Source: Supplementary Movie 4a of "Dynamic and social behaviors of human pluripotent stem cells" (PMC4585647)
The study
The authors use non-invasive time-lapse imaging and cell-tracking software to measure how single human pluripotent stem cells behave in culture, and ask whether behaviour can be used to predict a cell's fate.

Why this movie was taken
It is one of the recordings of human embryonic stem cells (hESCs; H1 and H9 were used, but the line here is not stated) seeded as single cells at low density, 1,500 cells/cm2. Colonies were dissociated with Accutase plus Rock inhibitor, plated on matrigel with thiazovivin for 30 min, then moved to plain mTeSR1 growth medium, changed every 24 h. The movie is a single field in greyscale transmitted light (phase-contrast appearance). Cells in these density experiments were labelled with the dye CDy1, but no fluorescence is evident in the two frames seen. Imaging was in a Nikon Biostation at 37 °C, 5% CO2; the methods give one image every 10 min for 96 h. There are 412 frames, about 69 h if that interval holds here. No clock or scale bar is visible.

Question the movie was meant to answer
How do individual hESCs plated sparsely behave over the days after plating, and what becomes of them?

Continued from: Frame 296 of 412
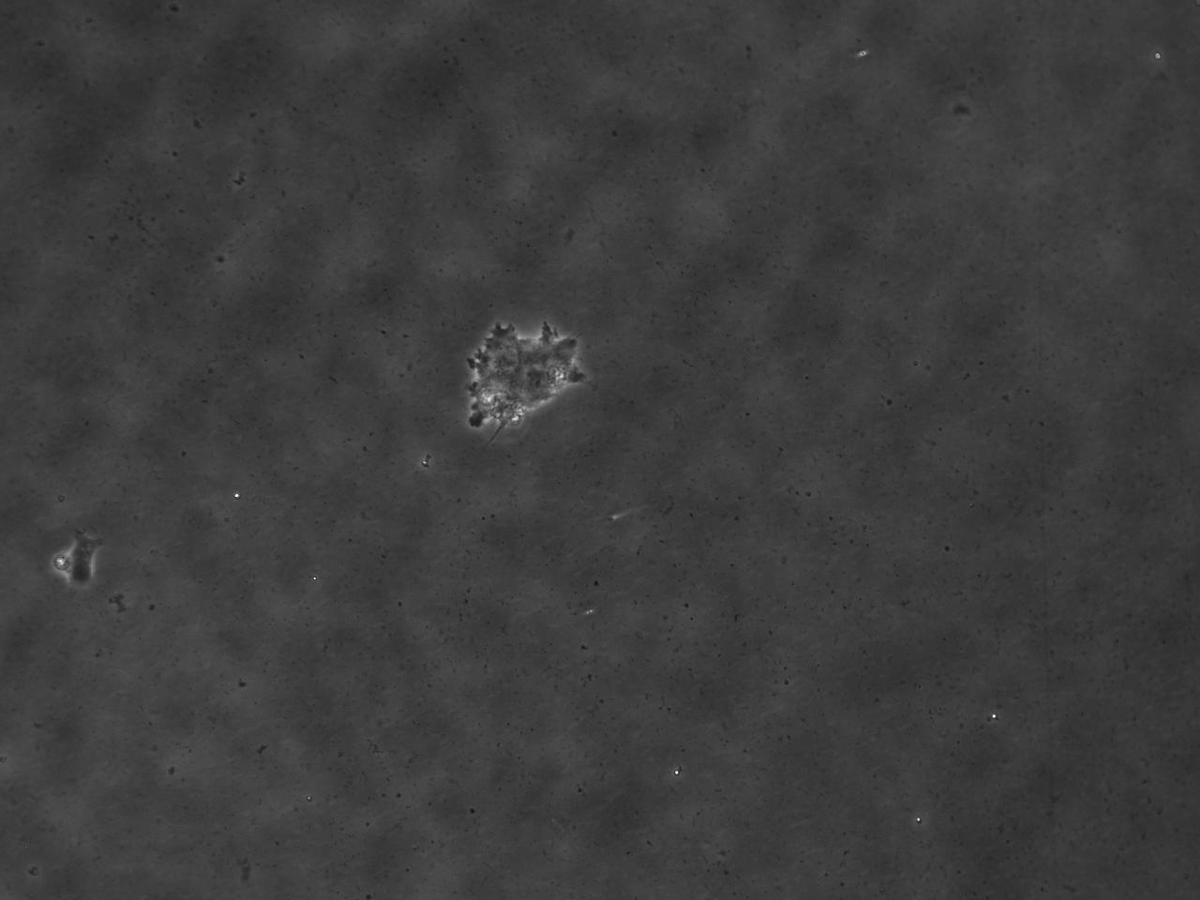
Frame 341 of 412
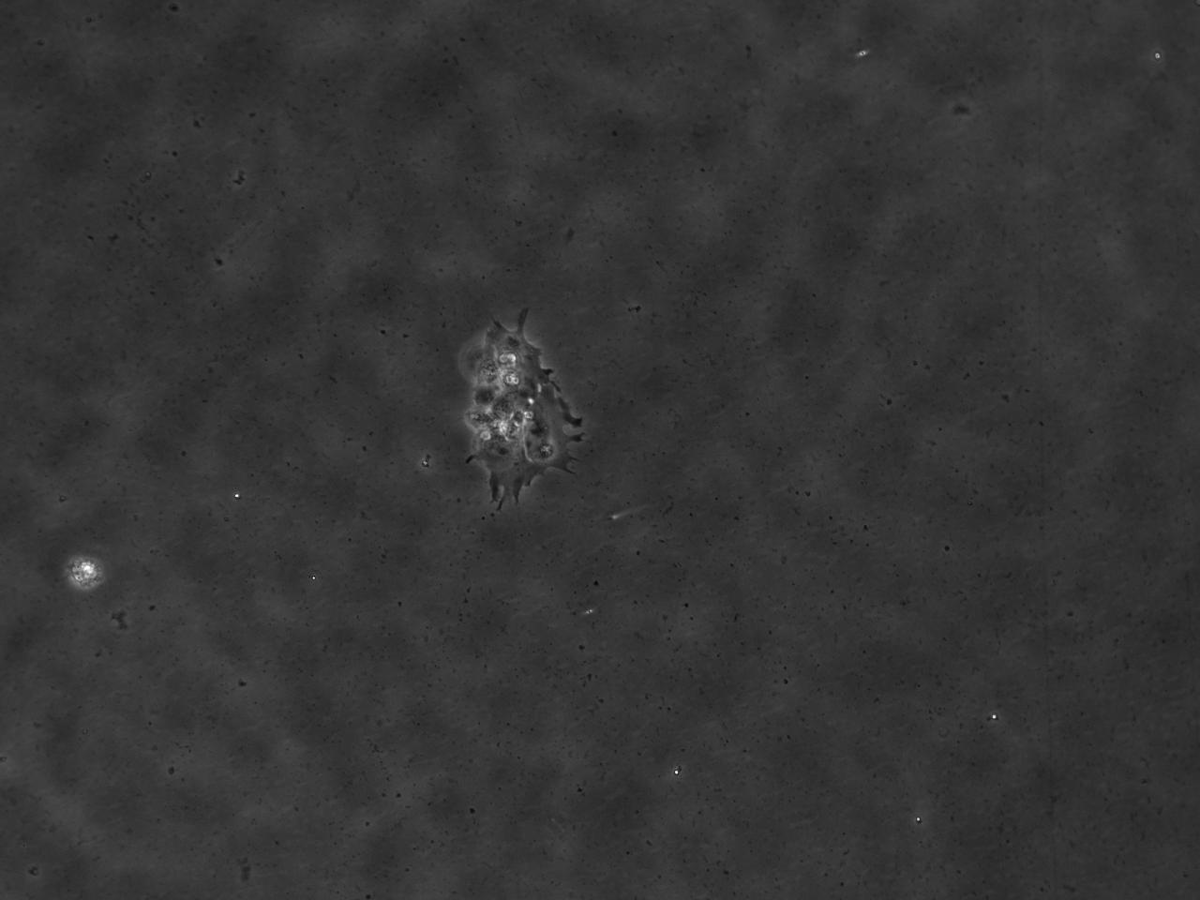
The colony has re-spread over nominally 7.5 hours, so its earlier contraction was largely reversible rather than a terminal collapse. Most of the recovery comes in the first 2-3 hours, as broad, tapering processes regrow at the rim. They are then remade repeatedly, and the body lengthens into an upright oval with spikes at both ends and along its right side. Local actin-driven protrusion and new matrix adhesions probably offset actomyosin tension.

The colony still seems to lose members while it recovers. A bright sphere rises near the top, lasts about 30 minutes, then fades in place into a pale, thin-walled swelling that lingers for over an hour. No daughters appear, so a dying cell that swells and lyses fits better than mitosis, though a large bleb is possible. Similar bright bodies at the left margin precede the pale swelling that clings there for hours. Small ringed bodies, probably debris or vacuoles, collect over the colony.

The outlier stays spread for about 5 hours, then balls up within about 40 minutes and remains round and granular. Death or severe contraction seems likelier than mitosis, though re-spreading remains possible.

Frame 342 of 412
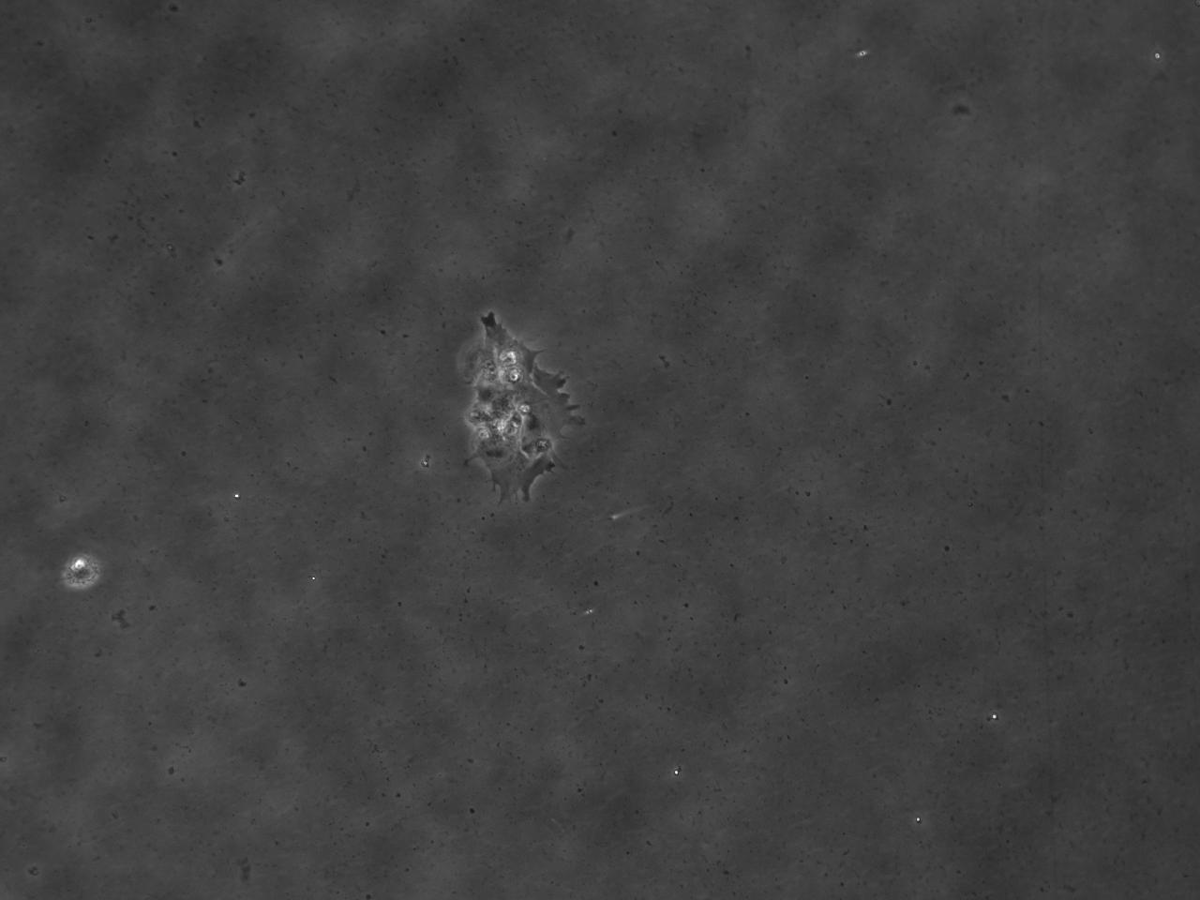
The colony's rim is turning over within a single interval while its body stays anchored, so adhesion and protrusion are both still active. Over nominally 10 minutes the paired spikes at its upper tip give way to one broader, dark-ended process. The right margin draws into scalloped, concave arcs between short points, and the lower spikes rearrange, with a stout one now at the lower right. Concave arcs between points fit an edge pulled taut by actomyosin between discrete matrix adhesions, with Rac/Arp2/3-driven extension probably renewing those points. The pale swelling on the upper-left margin and the ringed bodies barely change, so they are not transient blebs, which usually retract within a minute or two.

The outlier dims modestly, its granular interior darkening around an off-centre bright cap while its width stays the same. A step in illumination between these frames accounts for part of the dimming. Any real change could be early flattening beneath its carried round body or membrane failure in a dying cell; renewed protrusions would favour survival.

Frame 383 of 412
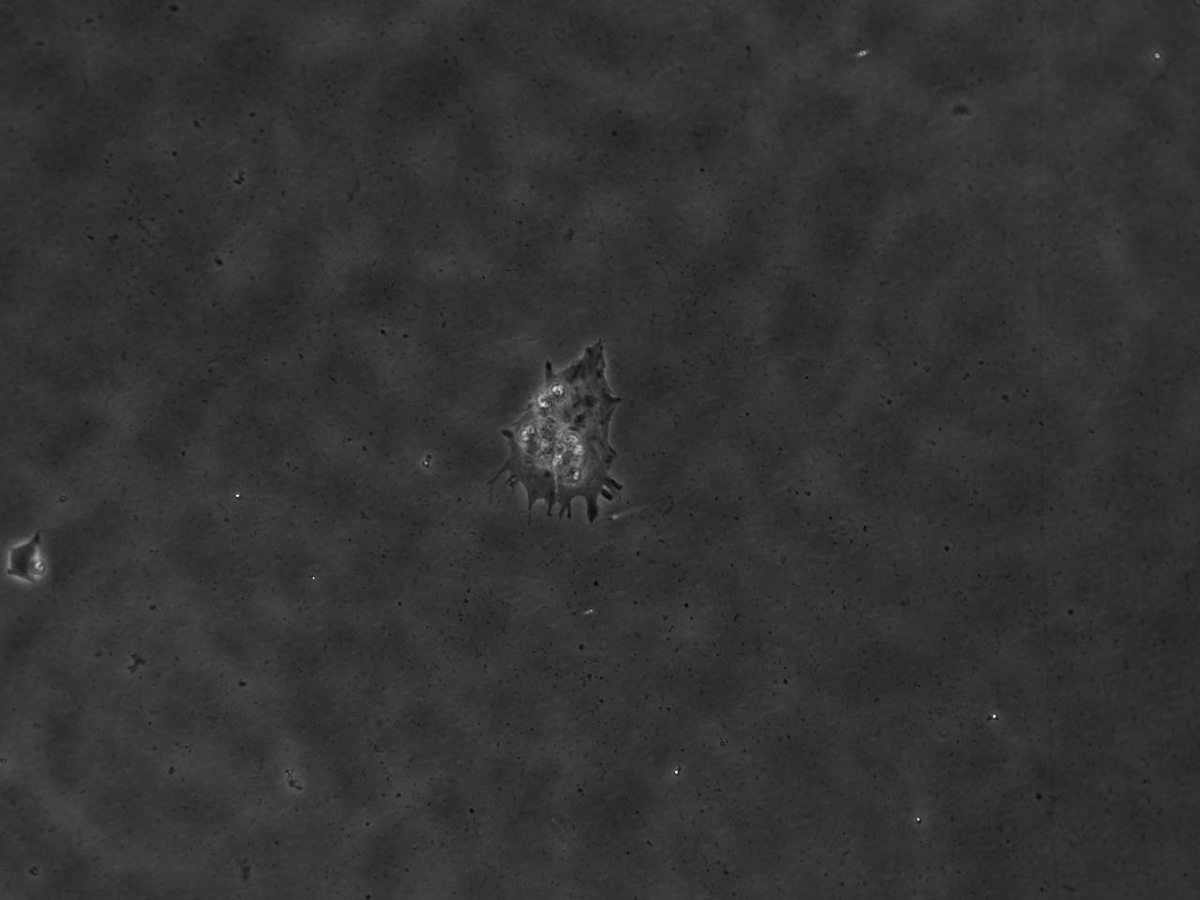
The surviving colony is now migrating as a unit, reversing its earlier leftward drift. Over nominally 7 hours it shifts right and downward by roughly half the width of its body, while specks on the matrix stay put, so this is not stage drift. Broad processes repeatedly reach out on its right side; the lower edge ends with many short spikes, and thin, drawn-out strands remain at the lower left, fitting retraction fibres. Front adhesions probably renew while actomyosin detaches the trailing edge, with cadherin junctions keeping the members together. The pale upper-left swelling is gone within about 70 minutes, but the ringed bodies travel with the colony, so they are attached to its cells or inside them. No division or clear increase in area is evident.

The outlier is alive, so I was wrong to favour its death. It elongates early, creeps leftward while still compact, then flattens into a dark, pointed polygon in the last 1-2 hours, trailing its bright body.

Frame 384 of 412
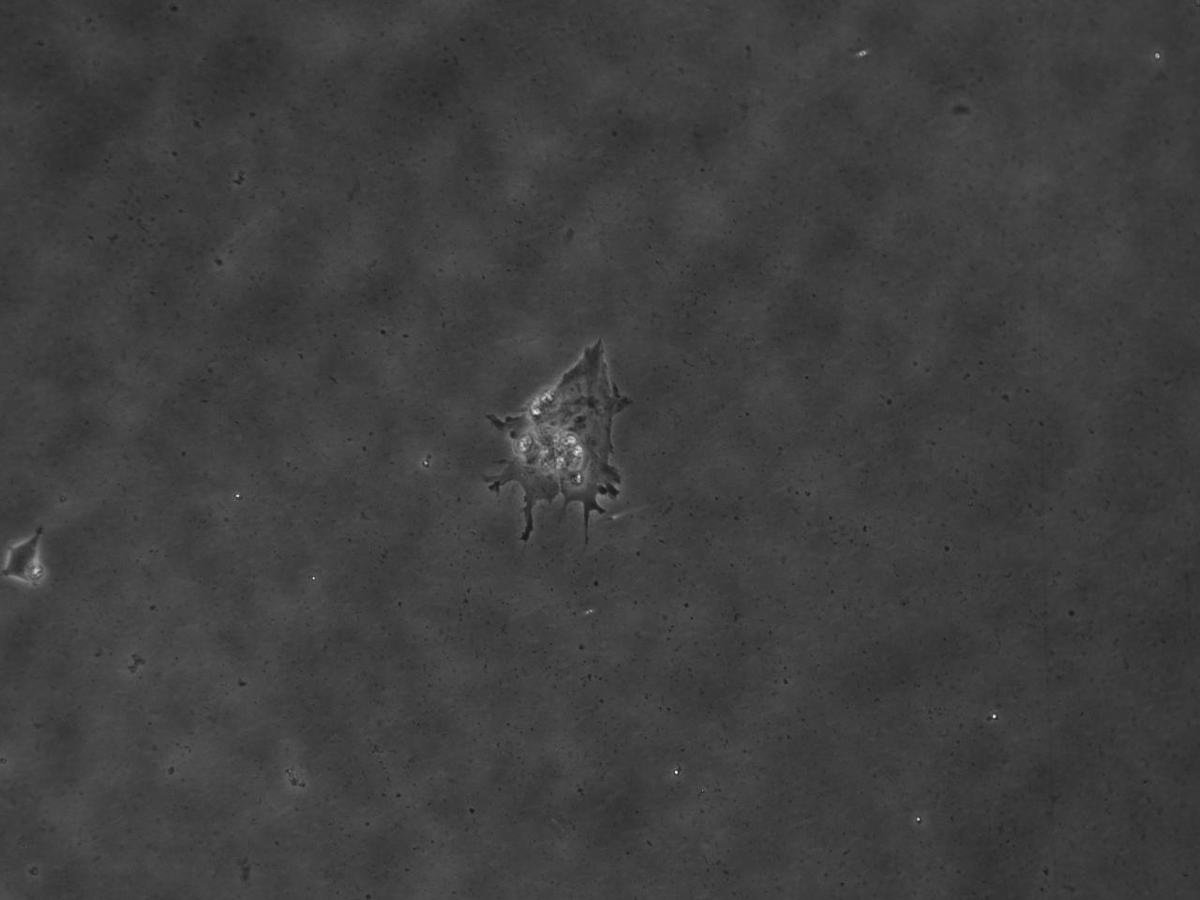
The colony is re-protruding from the side I had called its rear, so its direction of travel is not firmly fixed. Over nominally 10 minutes, dark-ended processes push out along the left and lower-left margins, where thin strands had trailed. The comb of short spikes below gives way to two longer ones separated by deeper concave arcs, while the upper-left spike withdraws, leaving a straight, taut edge up to the tip. Rac/Arp2/3-driven extension has probably restarted at a few adhesion sites, perhaps along old retraction fibres, as actomyosin pulls in the rim between them. The body hardly moves, so this is exploration rather than a proven reversal.

The ringed bodies keep roughly their arrangement, but the upper pair shifts with the retracting margin, as expected if they are attached to or inside the cells.

The outlier narrows and lengthens its upper process while its bright body shifts to its lower side, fitting continued active re-spreading. No division is evident.

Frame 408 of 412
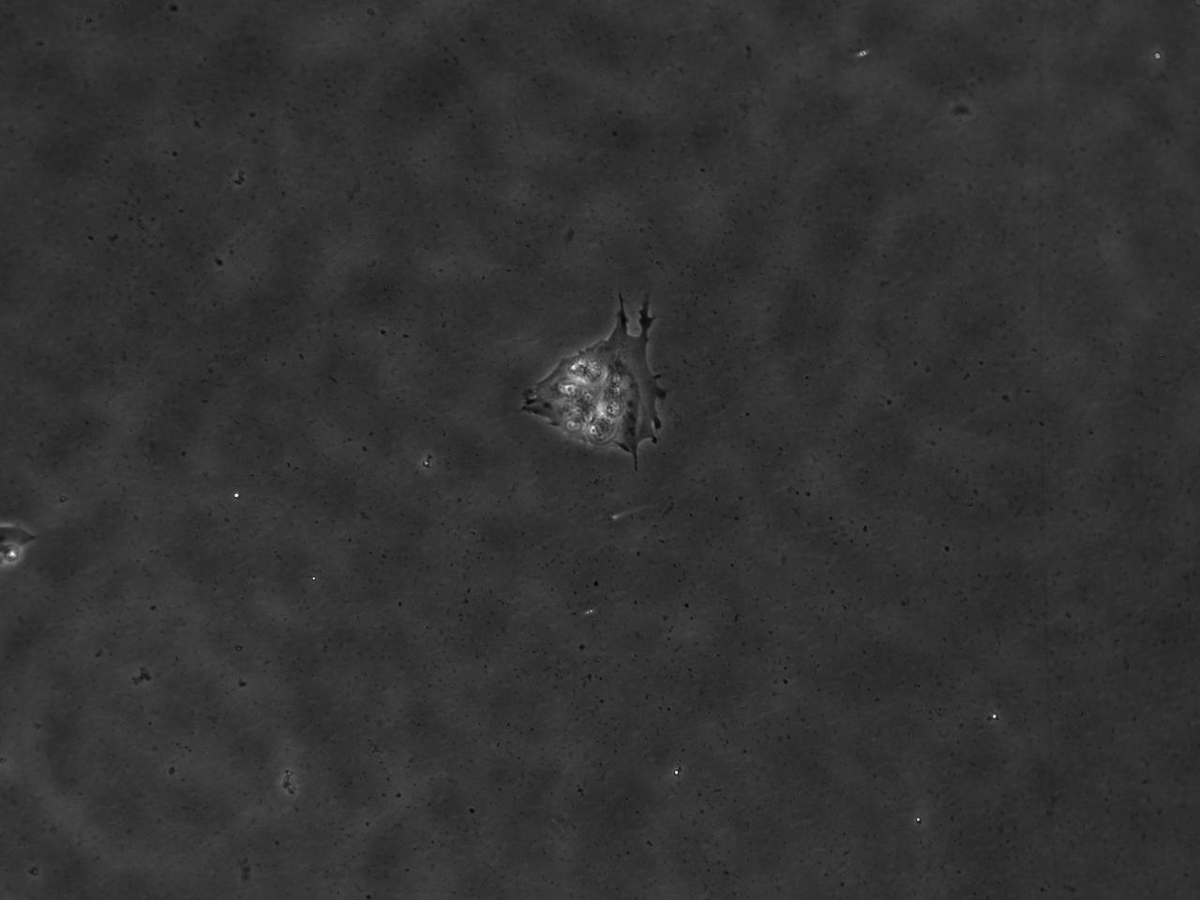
The colony has reversed the downward part of its drift, so its migration is not persistently directed. Over nominally 4 hours it moves up and right by about equal amounts while specks on the matrix stay put. Its lower rim withdraws gradually, then lets go most sharply within about 40 minutes late on. Around the midpoint it stretches into several long arms, then contracts into a small triangle with two new, dark-ended prongs at the top. New upper adhesions probably hold while actomyosin detaches the lower ones. The footprint does not grow and no division is evident, so the group is surviving without visible growth.

The ringed bodies draw together as the colony contracts but remain within its outline, which further favours attached or internalised debris, or vacuoles, over loose material. They and the absent internal borders prevent a count; so coordinated an outline suggests few cells.

The outlier creeps left, partly leaving the field, but keeps remaking processes with its bright body attached. It is alive and has not rejoined the colony.

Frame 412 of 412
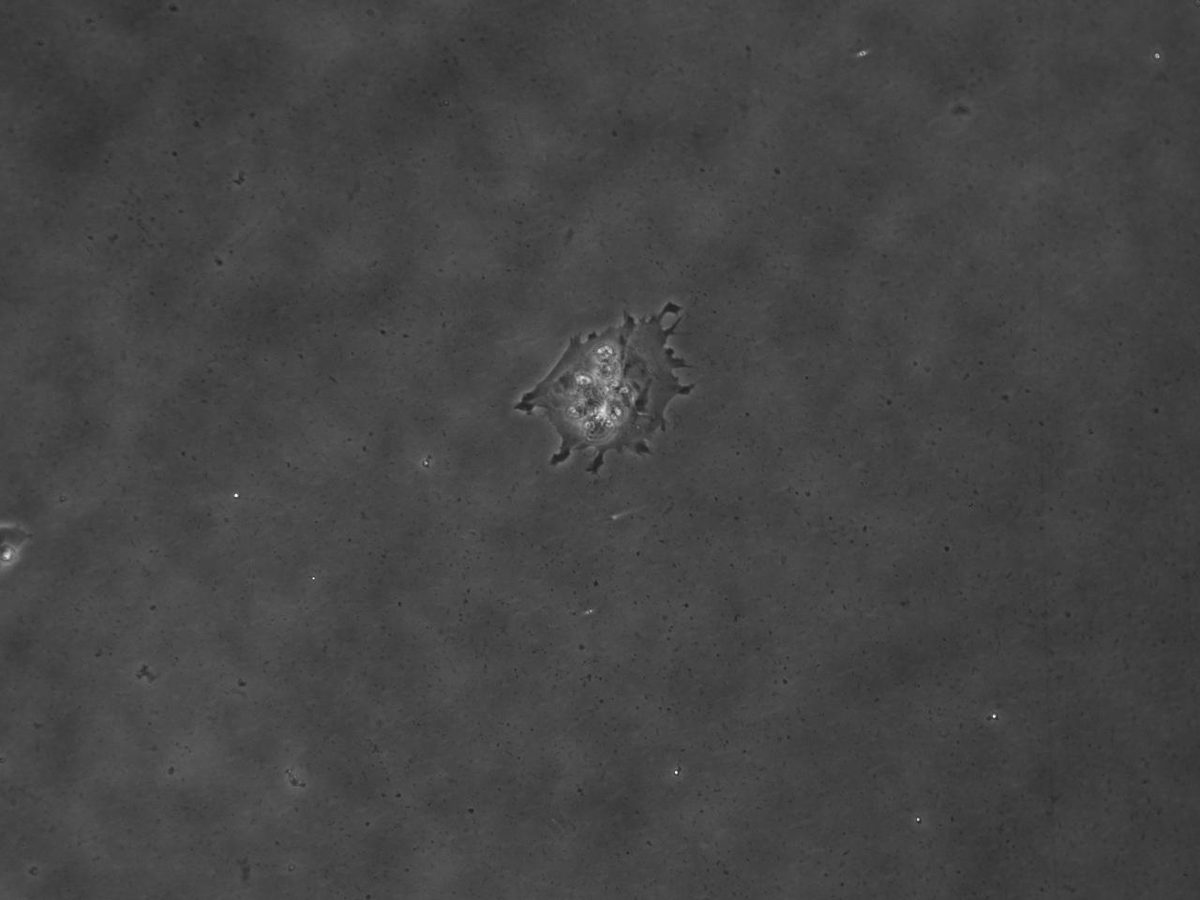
The colony is re-spreading, so its latest contraction was again reversible. Within the first nominal 10 minutes its two long upper prongs withdraw, correcting my guess that they were holding adhesions. A thin sheet fans out on the right, then short, dark-tipped processes appear along the lower rim, which had just let go, and lengthen most by the last frame. Rac/Arp2/3-driven extension is probably testing new adhesions around most of the edge, while actomyosin keeps the upper-left margin straight and the arcs between points concave. With protrusion on several sides, the group spreads with little net travel.

The ringed bodies stay in the thicker left and central part while the right-hand sheet is nearly free of them, perhaps a separate, flatter member. The outlier remains attached at the field's edge.

At nominally 68-69 hours, the field thus holds one small, motile group and one single cell: a few survivors, with early divisions but no demonstrable net growth.

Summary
Human embryonic stem cells depend on matrix adhesion and neighbour contact for survival; actomyosin tension can help build colonies or pull weakly anchored cells off the matrix. At first, about half the visible cells are spread and mostly solitary, while the rest are round, many probably dead. Over nominally the first 18 h, survivors crawl, meet and separate, and at least a dozen divide, both alone and in groups, while others fragment. Around 22 h, probable medium exchange clears most loose round bodies, and several attached groups collapse. By about 31 h, one central group has flattened into an epithelial-like colony; by 33 h it has recruited a previously blebbing mass. A second clearance at 44-45 h leaves this colony and one outlier. The colony contracts, then re-spreads by 57 h; it drifts left as a unit, then turns back right. At 68-69 h it remains small, with active protrusions, while the outlier survives at the field's edge. Cadherin junctions, Rac/Arp2/3-driven protrusion and ROCK-driven contraction probably explain these behaviours, but no molecule was imaged.

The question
Partly answered. Sparse hESCs spread, remodel protrusions, migrate, form reversible contacts and divide, but most are lost from this field (frames 1, 132 and 289). The central colony arises from cells already close together, enlarged by divisions within it (frames 2-14, 88-110) and later recruitment (frame 201), so it is not shown to be clonal. Several isolated cells divide by frame 111, so division does not require a colony, but sisters often separate and most of their lineages are later lost. No division is resolvable after the first clearance, though divisions inside the flat colony could be missed. Early division is thus not the limiting step here; loss of the progeny is, in line with other hESC time-lapse work in which daughters often die after the first division (PMC4110749). Loss combines death, detachment and possibly departure, which transmitted light cannot fully separate. The movie shows neither pluripotency nor differentiation, and one field cannot give survival rates.

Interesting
Bright spheres in the late colony fade into pale, thin-walled swellings without visible daughters (frames 284-296, 316-326), and ringed bodies accumulate and travel with it (frames 341-412). Members may be lysing while neighbours hold or engulf their remains; vacuoles or attached debris are alternatives. I am confident that the ringed bodies are associated with the colony, but not that they are internal. Confocal imaging with membrane, lysosome and caspase reporters, plus pre-labelled dying cells, would distinguish these.

Rounding and blebbing do not reliably mark death: early smooth spheres usually divide, a blebbing mass travels to the colony and spreads (frames 133-201), and the outlier balls up, then re-spreads (frames 328-383). Contractility may toggle around an adhesion threshold. I am fairly confident of the reversibility, less of the mechanism. Myosin and caspase reporters with timed ROCK inhibition would test it.

Attached groups contract around or after both clearances (frames 132 and 289), but the right-hand chain starts before the first, and the second contraction reverses. Shear, cooling or fresh medium could contribute; causation is uncertain because exchange times are inferred and contraction also occurs at other times. Compare mock, warmed conditioned-medium and fresh-medium exchanges, with and without ROCK inhibition.

